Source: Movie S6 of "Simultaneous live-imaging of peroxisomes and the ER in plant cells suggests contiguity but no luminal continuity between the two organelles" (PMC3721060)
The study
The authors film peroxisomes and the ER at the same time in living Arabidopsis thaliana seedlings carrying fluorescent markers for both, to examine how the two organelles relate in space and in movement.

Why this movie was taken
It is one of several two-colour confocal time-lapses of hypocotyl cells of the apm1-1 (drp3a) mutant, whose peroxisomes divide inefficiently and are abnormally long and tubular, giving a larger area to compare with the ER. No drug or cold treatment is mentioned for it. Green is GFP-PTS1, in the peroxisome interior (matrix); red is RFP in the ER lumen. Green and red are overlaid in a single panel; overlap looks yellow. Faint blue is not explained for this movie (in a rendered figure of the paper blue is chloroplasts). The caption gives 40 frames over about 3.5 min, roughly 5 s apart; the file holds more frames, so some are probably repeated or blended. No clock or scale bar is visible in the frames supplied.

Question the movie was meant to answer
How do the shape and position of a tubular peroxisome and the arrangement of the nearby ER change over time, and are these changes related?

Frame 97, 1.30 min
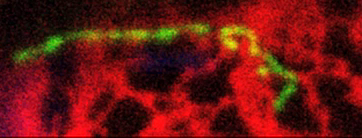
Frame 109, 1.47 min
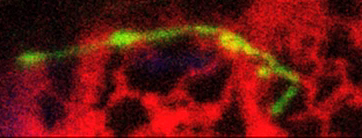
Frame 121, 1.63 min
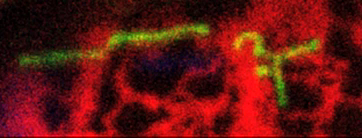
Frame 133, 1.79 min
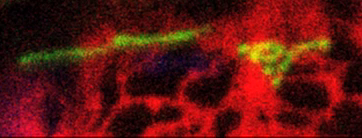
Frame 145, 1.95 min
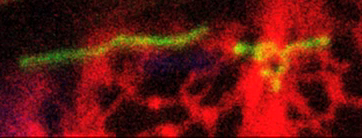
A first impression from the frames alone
Matrix beading appears on stretching, coarsens from several beads to one or two, then erases: possible tension-driven pearling. Seen: as the long peroxisome straightens, GFP-PTS1 breaks into several swellings (1.30 min), then two large ones (1.40 min), then one dominant body plus a small one at the free tip (1.47 min), and is nearly smooth by 1.59-1.63 min. Single or multiple swellings return with a thinned inner tip at 1.87-1.90 min and again at 2.12-2.20 min, in different places, and fade by 2.28 min. Established: membrane tubes under raised tension can pearl, and pearls can coarsen by draining into neighbours. Inference: the ordered many-to-few sequence goes beyond the notes' general matrix flow and suggests a physical instability that could preset or mimic division sites when DRP3A is impaired. Passing cargo, focus changes or local overlap of folds are alternatives, though the notes found total GFP-PTS1 nearly constant.

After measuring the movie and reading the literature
One plant peroxisome beads when longest, then smooths
In one thread-like peroxisome of a division-impaired plant, the contents gathered into swellings joined by thin necks three times, each time when the thread was about 3-7% longer than just before or after, and it became far more even again by the next picture about 5 seconds later.

What could not be tested comes first: these files carry no membrane marker, no tension readout and no fast z-stacks, so cause and mechanism are open. The test that could be run, repetition elsewhere, did not support the length link.

In this mutant, peroxisomes divide poorly and become long threads tangled with the ER. The movie holds 44 scans about 5 s apart. In 6 of 44, forming three episodes in one long peroxisome, the matrix signal breaks into swellings with thin necks: variation along the thread is 0.31-0.46 against 0.12-0.26 in the other 38. Total signal stays within about 5% of neighbouring scans, except one 7-10% lower where the tip is uncertain. That speaks against focus loss or cargo, and a folded thread should be shorter.

All 3 of 3 episodes fall at a local maximum of length, about 3-7% above neighbouring scans by most measures. Length and beading correlate at zero lag (r=0.73 over all scans; 0.79-0.81 in a retest with uniform thresholds and one trimmed tip). Separation is good but not perfect: 6 of 6 beaded scans exceed every smooth scan at one threshold, 5 of 6 at four others.

The simplest reading is that moving ER or cytoplasm pulls the tethered thread, and a tube with fixed contents and membrane lengthens by becoming beads on a thread. The area estimate is compatible but noisy. Squeezing by a crossing ER strand remains the main rival.

Other movies limit the claim. In S4 a small-beaded thread smooths within a scan, but without clear shortening and with matrix entering it. In S5 a tubule lengthens by uncoiling from 108 to 168 pixels without becoming more beaded. S3 has straight tubules without beads. Extension that draws on coils need not stretch the tube (inference), but the link rests on one peroxisome.

Two parts of the original claim fail. Many-to-few coarsening occurs in 1 of 3 episodes. No bead or neck became a break, so presetting division sites is unsupported. Erasure is incomplete after the first episode.

The paper prints beaded stages in Figures 4B and 4D without discussing them and uses this movie to argue that ER pulls tubules apart; Figure 5 adds no time series. The nearest result is ER stretching proposed to bead plant mitochondria (PMC4585081). What remains is timed, reversible beading of one peroxisome at its length maxima, in a mutant lacking the DRP3A division protein usually invoked for plant peroxisome beads (PMC4740372).

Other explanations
1) Matrix pushed or squeezed by crossing ER or motors, with lengthening a by-product: about 25%. For: the first large bead sits near the kink at the crossing strand; in S4 matrix enters the thread without shortening. Against: green-red correlation along the tubule is weak, -0.06 to 0.36 in beaded scans and similar in quiet ones.
2) Focus or tilt: about 10%. Against: gains offset losses, total near constant. For: later dimming of the outer half could be partly defocus.
3) Folds or overlap: about 4% for the long peroxisome, which is longest when beaded. The blob on the short one at frame 109 lies where a hook was before and after, so may be a fold.
4) Division-machinery constriction as sole cause: about 4%. Beads appear and vanish within 1-3 scans at different places in a drp3a mutant; residual DRP3B or PEX11 could still set necks.
5) Passing separate cargo or encoding/saturation artefact: about 2%; no body enters or leaves, beads persist in settled frames.

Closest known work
NEAREST: PMC4585081 (opened), plant mitochondria including nmt1-2 and drp3a mutants: beads-on-a-string attributed to ER-driven stretching (Fig 3E, one image 'suggesting' it). Same idea; different organelle. What is left as new: the same look in a peroxisome, with three timed, reversible episodes at length maxima; in the passages read it gives no length-locked reversal.
PMC4740372 (opened): beaded plant peroxisomes ascribed to DRP3 constriction then fission; here beads come and go in a drp3a mutant.
PMC4467191 (opened): PTS1 like beads on a string in fission-deficient mammalian peroxisomes, tied to PEX11-beta; no stretch link in passages read.
PMC8853631 (opened): review; beads as a division step; suggests testing membrane tension in peroxisome division.
PMC13627768 (opened): review of reversible, also mechanically induced, mitochondrial pearling; a search of it for 'peroxisom' returned no passage.
PMC11900186 (abstract only): tension-driven bulging of retraction fibres.

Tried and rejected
First traces ran into the touching neighbour or broke at a thin neck; tips were recut, with a lower threshold for scan 26; the uniform-threshold retest kept the correlation but not the full separation. Bead count rejected as a measure: quiet scans give up to five peaks. Straightness alone rejected as trigger: quiet scans reach an end-to-end/contour ratio of 0.99 too. ER brightness does not predict bead position. Ordered coarsening fails in 2 of 3 episodes. First S4 trace failed; the second gives no support for length-locking. S5 upper tubule: no coupling during extension; S5 lower: confounded.

